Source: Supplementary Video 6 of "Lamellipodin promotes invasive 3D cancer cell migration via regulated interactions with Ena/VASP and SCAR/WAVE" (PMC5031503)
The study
The authors change Lpd levels, or its binding to Ena/VASP and Scar/WAVE, in breast cancer cells, and test protrusion, response to EGF, invasion and metastasis.

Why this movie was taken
It appears to belong to the micropipette assay, in which an EGF-filled pipette makes a local EGF gradient beside an MTLn3 cell (rat mammary adenocarcinoma). Cells carried either a control shRNA or an shRNA lowering Lpd. The file has no descriptive caption and the text cites only Video 5 for this assay. From the order of the files this is probably the Lpd-shRNA2 cell, with Video 5 the control, but that is not certain. One panel, greyscale transmitted light, apparently DIC, with no fluorescent marker. The bright pointed object at the top of the first frame is taken to be the pipette tip. The printed clock runs from 00:00 to 08:00 (min:s), 161 frames, so about 3 s per frame. No scale bar.

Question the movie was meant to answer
Does the cell edge change once the EGF pipette is present, when, and on which sides relative to the pipette?

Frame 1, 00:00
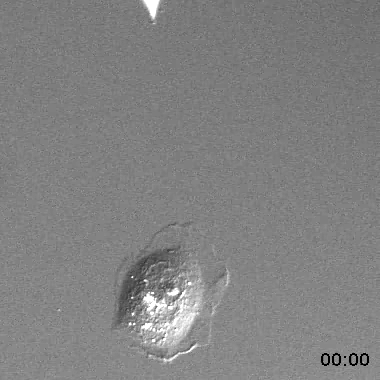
This MTLn3 carcinoma cell sits alone on its substrate as a thick, granular body holding the nucleus and many refractile vesicles, skirted by a thin lamella where actin-driven protrusion takes place. In such cells, EGF binding its receptor is known to trigger a burst of actin assembly at the margin within minutes: cofilin makes fresh barbed ends, Scar/WAVE activates Arp2/3 to branch new filaments, and Ena/VASP keeps filaments elongating. Lamellipodin binds both Scar/WAVE and Ena/VASP at the leading edge, so lowering it should test how far the cell depends on that link to turn a local EGF signal into directed protrusion. This is probably the knockdown cell, but its appearance cannot confirm that.

For now the cell is spread but not clearly committed to one front. It has a thin, faint lamella facing the pipette, a lobe on one flank, and a sharper, high-contrast rim at the end away from the pipette, perhaps a slightly lifted or ruffling edge. The pipette tip lies roughly one and a half cell lengths off, so any gradient would have to reach the cell by diffusion. A single frame cannot show whether EGF has arrived or which edges are moving, so this shape serves as the baseline.

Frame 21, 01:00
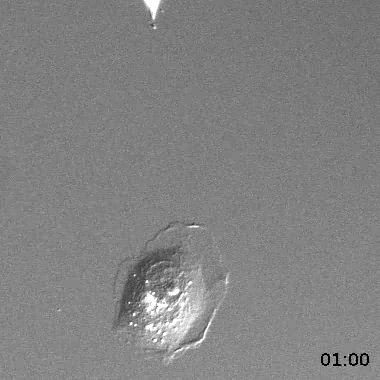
The cell remodels its far edge rather than extending it: the square corner between the lobe's flank and the far end draws in by about 4% of the cell's length, while its thin margin thickens into a sharp, high-contrast rim. The nearly straight edge seen there by 01:00 comes mainly from losing this corner; the shallow recess beside it hardly moves. A ridge just behind the rim shifts inward with it from about 00:20. This fits a ruffle, in which actin at the margin lifts and folds the membrane and is carried rearward instead of pushing the edge forward, probably because adhesion there is weak.

The clearest outward movement is on the shoulder between the pipette-facing lamella and the lobe, where a faint margin bows out slightly. The crest facing the pipette sharpens but gains only about 1% of cell length, and the opposite flank moves out about as little. A small molecule like EGF could diffuse this far well within a minute, so this may be an early, poorly oriented response. Spontaneous ruffling is equally possible, since no pre-stimulus period is identified. The cell body stays in place, so this is local edge remodelling rather than migration.

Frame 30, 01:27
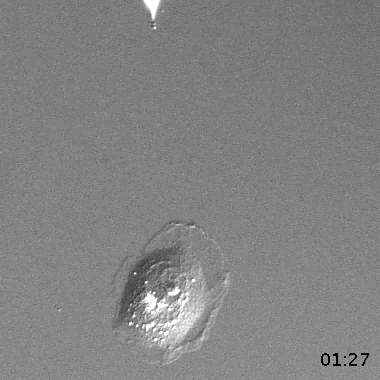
The cell is pushing a thin new sheet past its old rim on the flank and far corner, still with no clear advance toward the pipette. The sharp rim there fades from about 01:06 and becomes two roughly parallel contours, with a faint outer margin lying slightly beyond the inner ridge. This supports the earlier reading of a thickened or ruffled edge: probably fresh actin is assembling at the membrane in front of it, while the older ridge flattens or is left behind. The far corner also broadens into a rounder, thin skirt.

The pipette-facing lamella keeps its position, but its outline becomes smoother and its bright crest fades late in the interval, perhaps as a small fold settles onto the substrate. The margin from there to the flank lobe is now easier to trace, though the gain is mostly in contrast rather than distance. The cell body stays put, so protrusion remains modest and is not visibly steered by the presumed EGF source.

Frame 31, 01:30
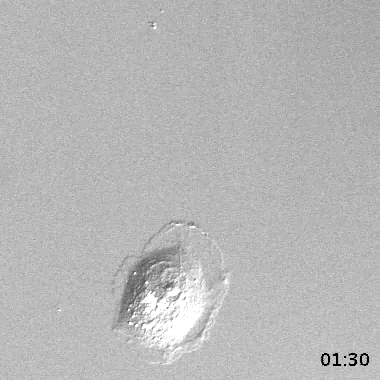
The cell holds its shape over these 3 s, but its surroundings probably change: the presumed pipette is gone by 01:30, leaving only small specks where its tip was. If it was withdrawn, EGF delivery ends here and the remaining gradient should flatten by diffusion. Receptors already occupied could keep signalling to actin for minutes, as is known for EGF-stimulated cells, so protrusion need not stop with the source. A pipette lifted out of view but still releasing EGF cannot be excluded.

The pipette-facing crest, the flank lobe and the double rim at the far flank all keep their positions. The lobe's edge, the fine lines across the front lamella and the granules look sharper because brightness and probably focus shift as the pipette disappears, so they are not evidence of new actin assembly. Later movement must therefore be judged by edge position, and no longer as a response to a confirmed, sustained source.

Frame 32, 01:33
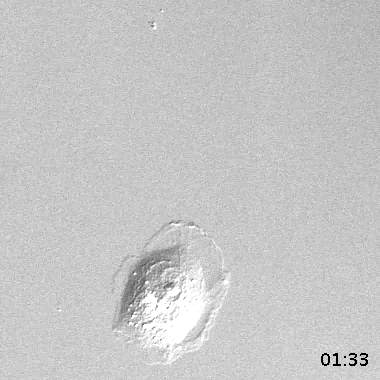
The cell makes no measurable protrusion or retraction over these 3 s. The pipette-facing crest, the margin running to the flank lobe and the double rim at the far flank all stay in place, and the cell body does not move. The lamellar margin beside the lobe now shows as a continuous fine line, but it lies where its fainter trace lay before. The whole field has brightened again, so this is better contrast rather than new actin at the edge.

The stillness says little about signalling. Lamellipodia typically advance by only a few micrometres per minute, so one interval allows at most a barely visible step, and EGF receptors could be active without it. If the pipette has been withdrawn, it has caused neither collapse nor a surge so far. The now clearly traced margin gives a better baseline for judging whether the side that faced the presumed source later advances.

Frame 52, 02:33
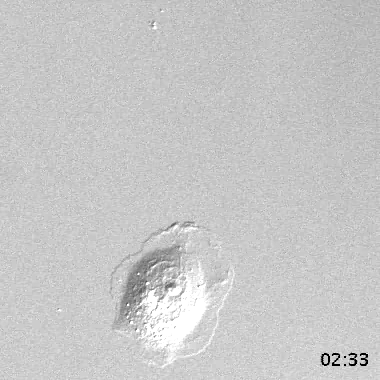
The cell keeps spreading around its sides rather than advancing toward where the pipette was. On the lobe's flank, the double contour resolves into one smooth rim slightly farther out, and the inner ridge flattens into a broad, thin sheet. This supports the earlier view of new lamella forming beyond an older ridge, probably by branched actin assembly pushing the membrane while the ridge settles or disassembles.

The opposite flank now joins in. Its edge moves out slightly, and the notch separating it from the front lamella fills, mostly after about 02:00, leaving a nearly continuous margin. The pipette-facing crest instead thickens and folds without a net advance, suggesting ruffling: actin may be assembling there, but the membrane lifts instead of gaining ground, perhaps through weak adhesion. The margin between crest and lobe breaks into beads and fades with little retraction, probably thinning.

Activity on several sides fits diffuse, lingering EGF signalling, but spontaneous spreading remains possible.

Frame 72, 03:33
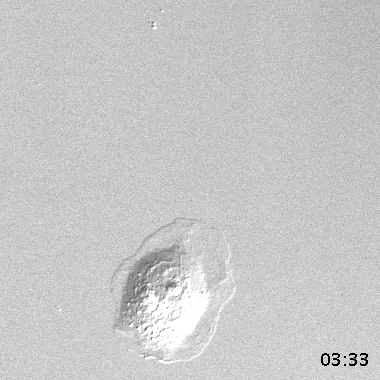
The cell now builds its clearest new lamella on the shoulder between the pipette-facing crest and the flank lobe. The beaded margin there re-forms as a continuous arc by about 02:42, then bows outward by about 5% of the cell's length, and by 03:33 it has nearly drawn level with the lobe. Its earlier fading therefore came just before renewed protrusion, probably by branched actin assembly under a broad membrane front.

The crest's folds smooth out after about 03:00 into a thin rim. The half of the crest nearest the shoulder moves forward by 2–4% of cell length, while the stretch pointing straight at the former pipette site gains almost nothing, so the ruffle has probably settled onto the substrate mainly on the shoulder side.

The far end splits its behaviour. Its lobe side keeps advancing as a thin sheet and fills the recess there, whereas the skirt around the old tip and behind it draws in. A thick ridge moves inward with that retreating rim, as in a ruffle carried rearward. The opposite flank hardly moves.

Protrusion therefore now includes the side partly facing the former pipette site, about two minutes after the pipette vanished, but the edge pointing away is also growing. Lingering EGF signalling could explain this, but so could spontaneous activity. The cell body does not advance.

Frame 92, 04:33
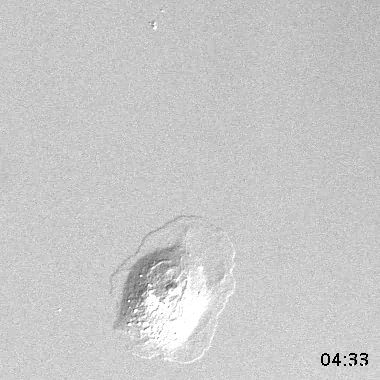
The cell keeps enlarging the shoulder lamella between crest and lobe, but more slowly. Its edge gains about 3% of the cell's length over the minute until it stands level with the lobe, which stays about where it was, leaving only a slight notch between them. This gradual gain of a thin sheet fits continued actin assembly at the membrane, with enough adhesion to hold the new ground. The late margin is less even, perhaps because neighbouring stretches now advance and pause separately.

The shoulder half of the crest also gains about 2%, with a thin rim, supporting the idea that its earlier folds settled into lamella. The far end does not rest. Its lobe side, which points away from the former pipette, advances by a further 2% as a smooth sheet, nearly matching the shoulder. Next to it the old tip draws in and its thick rim thins to a scalloped edge while the ridge behind moves inward until about 04:15, probably a ruffle carried rearward and flattening. The opposite flank moves barely, if at all.

About three minutes after the pipette vanished, the cell is therefore protruding both on a side partly facing that site and on a side facing away. The cell body has not followed, so it is spreading without migrating. Lingering EGF signalling and spontaneous protrusion remain indistinguishable.

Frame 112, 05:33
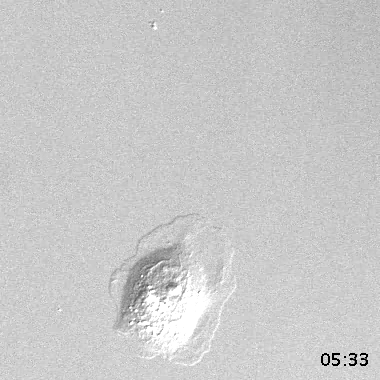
The cell's shoulder lamella stalls, while slower spreading continues elsewhere along its margin. The shoulder, which had been growing fastest, holds or slips back by about 1% of the cell's length. Its rim becomes fainter and patchy, while a ridge running parallel to it grows clearer just inside from about 04:54 and drifts inward. This is probably actin folding up or flowing rearward, so that assembly at the membrane is matched by inward movement; weak adhesion under the new sheet could contribute.

The margin from the crest toward the opposite flank creeps out by up to 3%, now the largest gain, and that flank develops a small fold with a second contour late in the minute, suggesting a ruffle. The lobe side of the far end gains another 1–2% and becomes more angular, while its skirt near the rear corner fades, perhaps retracting locally. New lamella thus forms on stretches well away from the stalled one, as if each stretch of edge ran its own cycle.

The cell body stays in place. Four minutes after the pipette vanished, the overall slowdown would fit fading EGF signalling, but also an ordinary pause in lamellar cycling.

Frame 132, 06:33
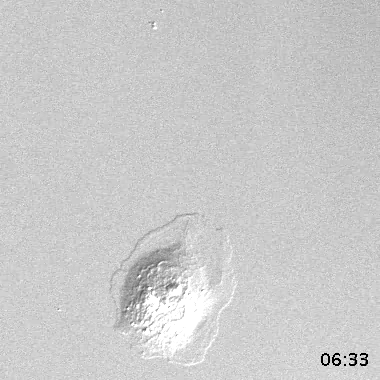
The cell now protrudes most clearly next to the opposite flank, where it fills the gap between that flank and the crest. The indentation in this margin shallows gradually over the minute, its edge gaining about 3% of the cell's length, and by 06:33 a nearly smooth, thin lamella runs from crest to flank. The flank's fold and second contour fade by about 06:12 while its outer edge stays put, so the ruffle probably flattened or disassembled rather than driving an advance. A faint skirt also becomes traceable from there toward the rear corner. Branched actin assembly with local adhesion would explain the filling, although membrane tension could also help straighten the concave edge.

The crest gains very little. The shoulder holds its position with a broken rim, continuing its stall. The lobe's lower margin moves out slightly, and the angular far end becomes rounder: its outer angle draws in while the stretch beside it moves out by a similar amount, so the sheet is reshaped rather than withdrawn.

The cell body has not followed. Five minutes after the pipette vanished, this patchy activity could be lingering EGF signalling or ordinary lamellar cycling.

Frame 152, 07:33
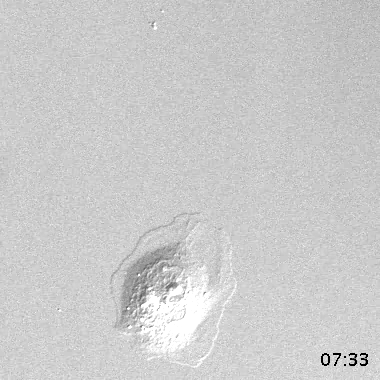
The cell finishes filling the gap on the opposite flank, then mostly holds its outline. The last small notch there smooths out by about 06:54, leaving a continuous margin from crest to flank whose outermost edge barely moves. A local burst of actin assembly, or membrane tension straightening the concave stretch, could explain a gain that stops once the edge is even.

The crest does not advance clearly. Its rim becomes slightly stepped and the fold behind it tilts, probably as the lamella's actin sheet rearranges or ruffles gently. The shoulder remains stalled with a faint, patchy rim, while the notch separating it from the lobe sharpens again, suggesting the two stretches are not protruding together. At the far end, the scalloped rim straightens and its rounded tip becomes pointed again with a very small outward gain, so the earlier rounding was reversible remodelling, not sustained retraction.

The cell body stays put. Six minutes after the pipette vanished, the cell has a broader skirt but no dominant front toward that site; waning EGF signalling and ordinary lamellar cycling both remain possible.

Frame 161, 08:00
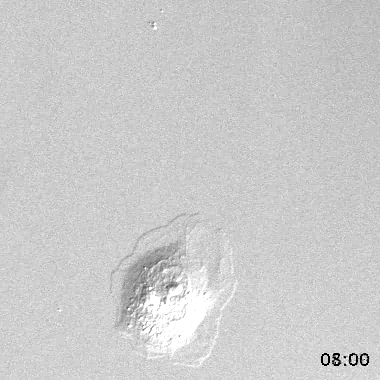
The cell ends the movie close to a standstill: over these 27 s it rearranges small parts of its margin without clear net protrusion. At the crest, the fold behind the rim fades and the step softens, but the thin rim parts into two short strands by 08:00 while the edge stays in place, probably a small ruffle flattening or folding over. The lobe and opposite flank hold, and the shoulder's patchy rim does not advance. The far corner stays pointed and only changes its outline slightly, which fits local remodelling better than directed growth or retraction.

Over the eight minutes, this cell gained most on the shoulder and on the lobe side of its far end, each about 10% of its length. The crest's two sides gained about 7%, but the stretch pointing straight at the presumed pipette site only about 3%, and the body never moved toward that site. The edge facing directly away therefore grew as much as any edge partly facing the pipette. A weakly oriented EGF response, perhaps limited by low Lpd, would fit. So would spontaneous lamellar cycling, because the pipette was visible only for the first 90 s and no pre-stimulus period is identified.

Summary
An MTLn3 cell spreads, probably by assembling branched actin behind its membrane. In EGF-stimulated MTLn3 cells, cofilin-made barbed ends peak at about 60 s and Arp2/3-dependent ones at about 180 s [PMC5066228]; Lamellipodin binds Ena/VASP and Scar/WAVE at the edge. None of these molecules is visible here.

With the presumed pipette in view (00:00–01:27), the cell first pulls in the corner of its far end as a ruffled rim, then puts out a thin sheet beyond it. The pipette disappears at 01:30 without immediate collapse or surge. From 01:33 to 02:33 both flanks gain while the crest ruffles. From 02:42 to 04:33 the shoulder between crest and lobe advances fastest, joined by the nearby half of the crest; the lobe side of the far end grows steadily over the same time while the old tip draws in. The shoulder stalls by 05:33, the gap beside the opposite flank fills until about 06:54, and change is slight through 08:00. The body does not migrate.

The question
Yes for whether and when the edge changes, with little orientation. Before 01:30 the margin is remodelled but the crest gains only about 1% of cell length. From 00:00 to 08:00 the stretch pointing straight at the pipette site gains about 3%, the two sides of the crest about 7% and the shoulder about 10%, mostly after the pipette vanished. The lobe side of the far end, which points away, gains about 11%; the old tip loses ground (compare 01:30, 03:33 and 05:33).

Video 5, presumed to be the control, follows the same timing, including pipette loss at 01:30. That cell extends its pipette-facing edge steadily from the first frames, by about 6% of its length before 01:30 and 17% by 04:00, while its far edge later pulls back by about 4%. The cell here is thus slower to respond and less directed. This is one cell of each kind, the identities are inferred from file order, and there is no earlier baseline or gradient readout, so low Lpd as the cause remains a guess.

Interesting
First, this cell protrudes at both ends while the presumed control extends one front and draws in its rear. Low Lpd might weaken the front too much to suppress other edges. Lpd knockdown also slows EGF-receptor uptake in HeLa cells [PMC3801443], so longer-lived surface receptors could blur direction. I am confident of the contrast between these two cells, not of the cause. Many cells of each kind, with a receptor-activity reporter and Lpd put back, would test it.

Second, stretches of edge gain at different times: shoulder and crest together from about 02:40, the gap beside the opposite flank after 05:30, the far end more continuously. They may compete for actin regulators or membrane, or simply cycle independently. Edge kymographs with an Arp2/3 or Scar/WAVE reporter, in uniform EGF and without EGF, would separate these. The inward-moving ridges behind the retreating far corner, the old tip and the stalled shoulder suggest rearward-carried ruffles; F-actin speckle imaging would show whether actin flow moves them.

Third, the rear corner on the flank opposite the lobe stays pointed and nearly fixed, moving about 1% of cell length. It may be an old adhesion that resists remodelling. The fixed position is clear, the cause a guess. Paxillin imaging, with laser cutting of the corner, would test it.

